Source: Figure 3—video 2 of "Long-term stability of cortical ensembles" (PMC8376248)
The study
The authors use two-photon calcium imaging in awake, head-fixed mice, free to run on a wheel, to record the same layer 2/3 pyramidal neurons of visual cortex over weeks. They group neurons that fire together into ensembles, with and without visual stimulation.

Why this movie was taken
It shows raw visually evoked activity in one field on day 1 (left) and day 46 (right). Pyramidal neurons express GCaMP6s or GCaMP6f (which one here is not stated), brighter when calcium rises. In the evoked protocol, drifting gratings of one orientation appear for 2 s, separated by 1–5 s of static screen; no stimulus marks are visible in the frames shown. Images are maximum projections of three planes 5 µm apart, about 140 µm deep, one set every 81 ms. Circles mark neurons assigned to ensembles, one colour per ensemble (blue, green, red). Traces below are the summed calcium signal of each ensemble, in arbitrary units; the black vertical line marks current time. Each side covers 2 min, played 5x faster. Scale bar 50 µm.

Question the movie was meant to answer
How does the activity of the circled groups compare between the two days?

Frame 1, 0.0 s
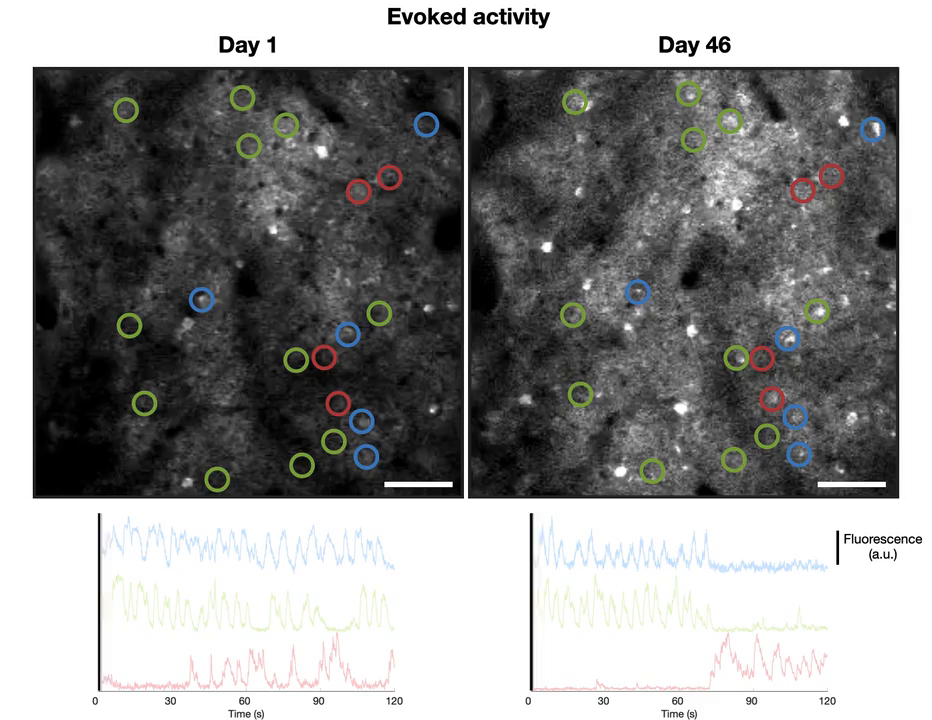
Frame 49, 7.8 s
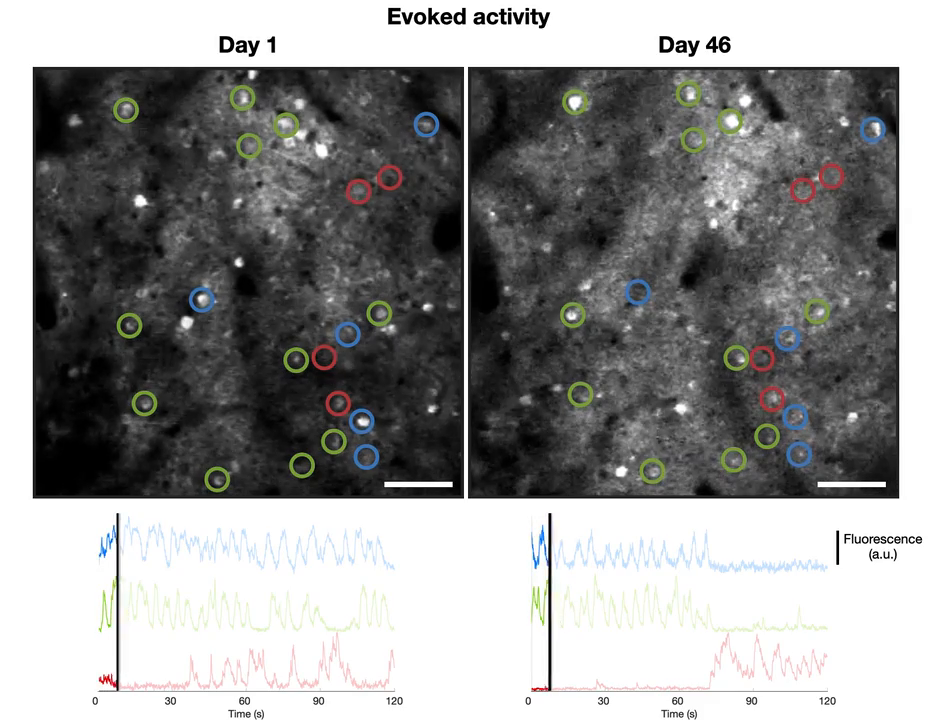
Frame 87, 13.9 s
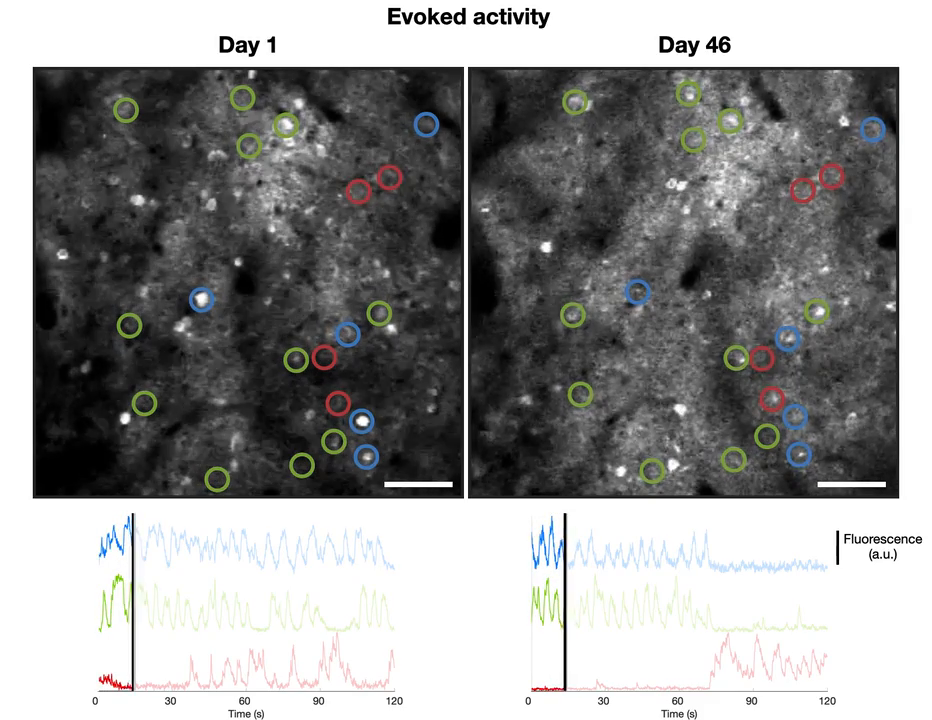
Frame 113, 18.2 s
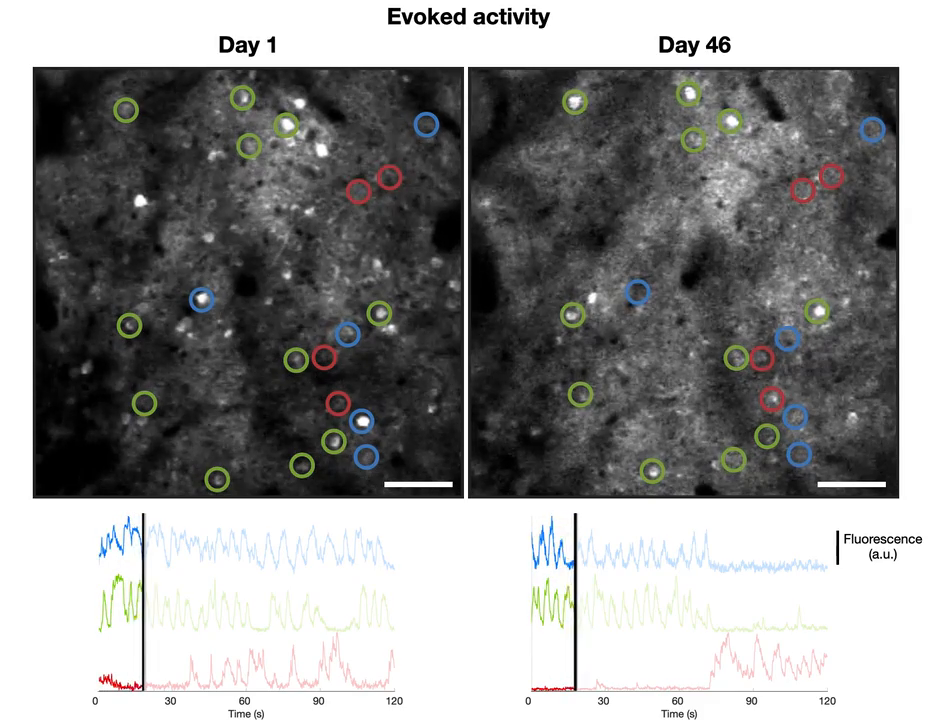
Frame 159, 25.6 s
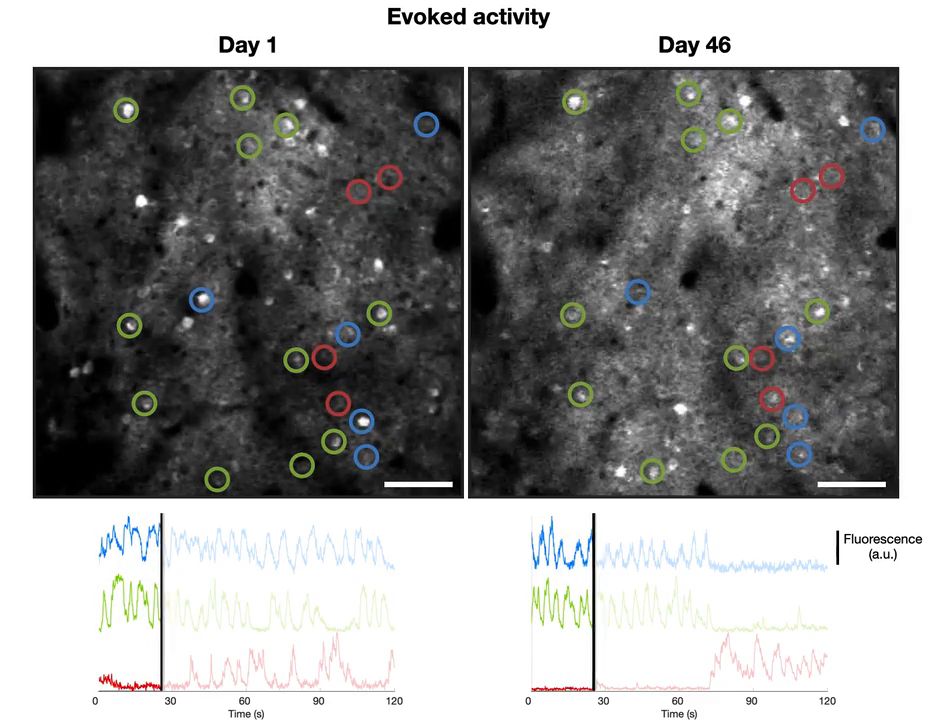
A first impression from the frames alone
Slow mutual exclusion between middle and bottom ensembles is kept across 45 days, though its time scale differs. On day 1 the bottom group's largest responses (near 64-69 s and 93-101 s) fall in the middle group's two long quiet periods. On day 46 the middle group's quiet period from about 77 s is the period of bottom-group activity. The earlier notes report opposition between the same kinds of cells without gratings on day 46. What persists may therefore be a relation between ensembles as well as their membership. Inference: shared inhibition or opposite modulation by brain state could give such winner-take-most behaviour, with dwell times near 10 s on day 1 and over 40 s on day 46. Exclusion is incomplete: middle flares occur near 94, 96 and 110 s while a bottom cell stays bright.

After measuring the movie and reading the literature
Two cell groups swap when the mouse stops
In one mouse, two groups of visual cortex neurons take turns being active on day 1 and again on day 46, and the single day-46 swap seen with gratings falls at the moment the mouse stops running; running state is therefore the simplest explanation, although on day 1 running was not published and whether the groups suppress each other was not tested.

Limits first. One mouse and one field were seen. No wheel, pupil or face trace accompanies the movies, and no ensemble was stimulated, so cause and mechanism cannot be tested directly. My stand-in for running, image jitter, did not remove the opposition when regressed out.

The opposition is there. Smoothed ensemble traces give r=-0.77 on day 1 and -0.89 on day 46. From pixels, 44 of 44 green-red cell pairs are negative in each of four recordings, two of them spontaneous and not used to choose the cells. Pairs beyond their own shift control number 29, 42, 23 and 44 of 44; spontaneous day 1 is weakest and depends on smoothing. At the single day-46 switch, 11 of 11 green and 5 of 5 blue ROIs fall and 4 of 4 red rise. Many uncircled cells follow the same axis, so the field changes state as a whole.

For evoked day 46 the state can be named. Gratings came at irregular intervals, like a bar code. Fourteen blue peaks match 14 of the 50 grating marks in Figure 1-figure supplement 5 (r=0.965, next best 0.62; none of 5000 permutations as good), and the alignment usually survives reading error (1642 of 2000 draws). That figure plots wheel speed: running stops at movie time 74.8 s, and the ensembles switch at 74-75 s. Gratings continue afterwards.

Elsewhere running is inferred. Jitter of static tissue is 1.5-2.3 times higher when the green network dominates, in 4 of 4 recordings. Against this, evoked day-1 correlations with jitter are modest, and the paper's mean speed is lowest on day 1, though green is active 75% of that window. Arousal without running may apply there. The "10 s versus over 40 s" contrast is not established: each window is 2 min, and the evoked day-46 value comes from one switch.

The reader proposed shared inhibition or opposite modulation by brain state. The second is supported; the first is untested. Fast residuals within a state oppose beyond chance in 1 of 6 segments and agree beyond chance in another.

The source paper already plots this. Figure 1-supplements 4 and 5 show locomotion-negative and locomotion-positive cells alternating, Figure 4-supplement 3 shows complementary blocks on days 1, 2, 10 and 46, and Figure 3-supplements 2 and 3 show persistent ensemble-locomotion correlations. It does not name or measure opposition between ensembles. Ranson 2017 reported stable locomotion correlations of both signs over 14 days. What is left is a number for one mouse.

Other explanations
(a) Arousal or another brain state without running: fits day 1, where running is not published; untested without pupil data. About 25% for day 1, 5% for evoked day 46.
(b) Direct mutual inhibition as the primary cause: 8%. For: opposition survives jitter regression in 4 of 4 recordings; fast residuals are negative beyond the shift null in 1 of 6 within-state segments (-0.66, spontaneous day 46). Against: the other 5 are not (-0.11, -0.01, +0.42, -0.52, -0.21), and +0.42 is beyond the null in the opposite direction; blue and about half of uncircled cells switch too. It could also act downstream of running, which is untested.
(c) Selection by clustering of population vectors: sharpens the exclusion. Against as sole cause: evoked-movie ROIs oppose in the spontaneous movie (44 of 44 pairs on each day) and uncircled cells split the same way. 5%.
(d) z motion: a state-linked shift exists (evoked day 46 0.23 versus 0.10 px; template correlation between states 0.965, against 0.991 between halves of the red-off period), so a small depth change is possible. It does not readily give opposite changes in all 20 of 20 ROIs by group plus grating-locked responses. Under 5%.
(e) Splice, bleaching, display: 4-5 duplicate frames per panel, no splice seen; background change about 5% or less. Under 2%.

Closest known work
PMC8376248 (opened; the source): same cells and session with running, and rasters showing alternation over 46 days; between-ensemble correlation not computed.
PMC5289925, Ranson 2017 (opened by passages; nearest other paper): locomotion correlations of putative excitatory V1 neurons from -0.30 to 0.81, stable over 14 days. Same phenomenon per cell; differs in span (14 versus 45 days) and no ensembles. Left as new: only the measured size of opposition between named ensembles at 45 days in one mouse.
PMC5030095, 2016 (opened by passages): running modulates layer 2/3 excitatory cells, context-dependent; no multi-week tracking in the passages read.
PMC11015011, 2024 (opened by passages): onsembles and stimulus-inactivated offsembles, inactivation stronger during running; stimulus-locked, not slow alternation.
PMC8967903, 2022 (title and abstract only): sign of speed correlation differs across visual areas.

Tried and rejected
Phase-correlation jitter was quantised and was replaced by a gradient fit. Within-state fast correlations gave mixed signs. Jitter regression did not remove the opposition, so a claim of full explanation by running was dropped and the day-1 probability lowered. Fig 1-supp 4 day 46 does not look like the spontaneous window, by eye only, so it was not aligned. Searches found no paper on multi-week opposition between ensembles as such.

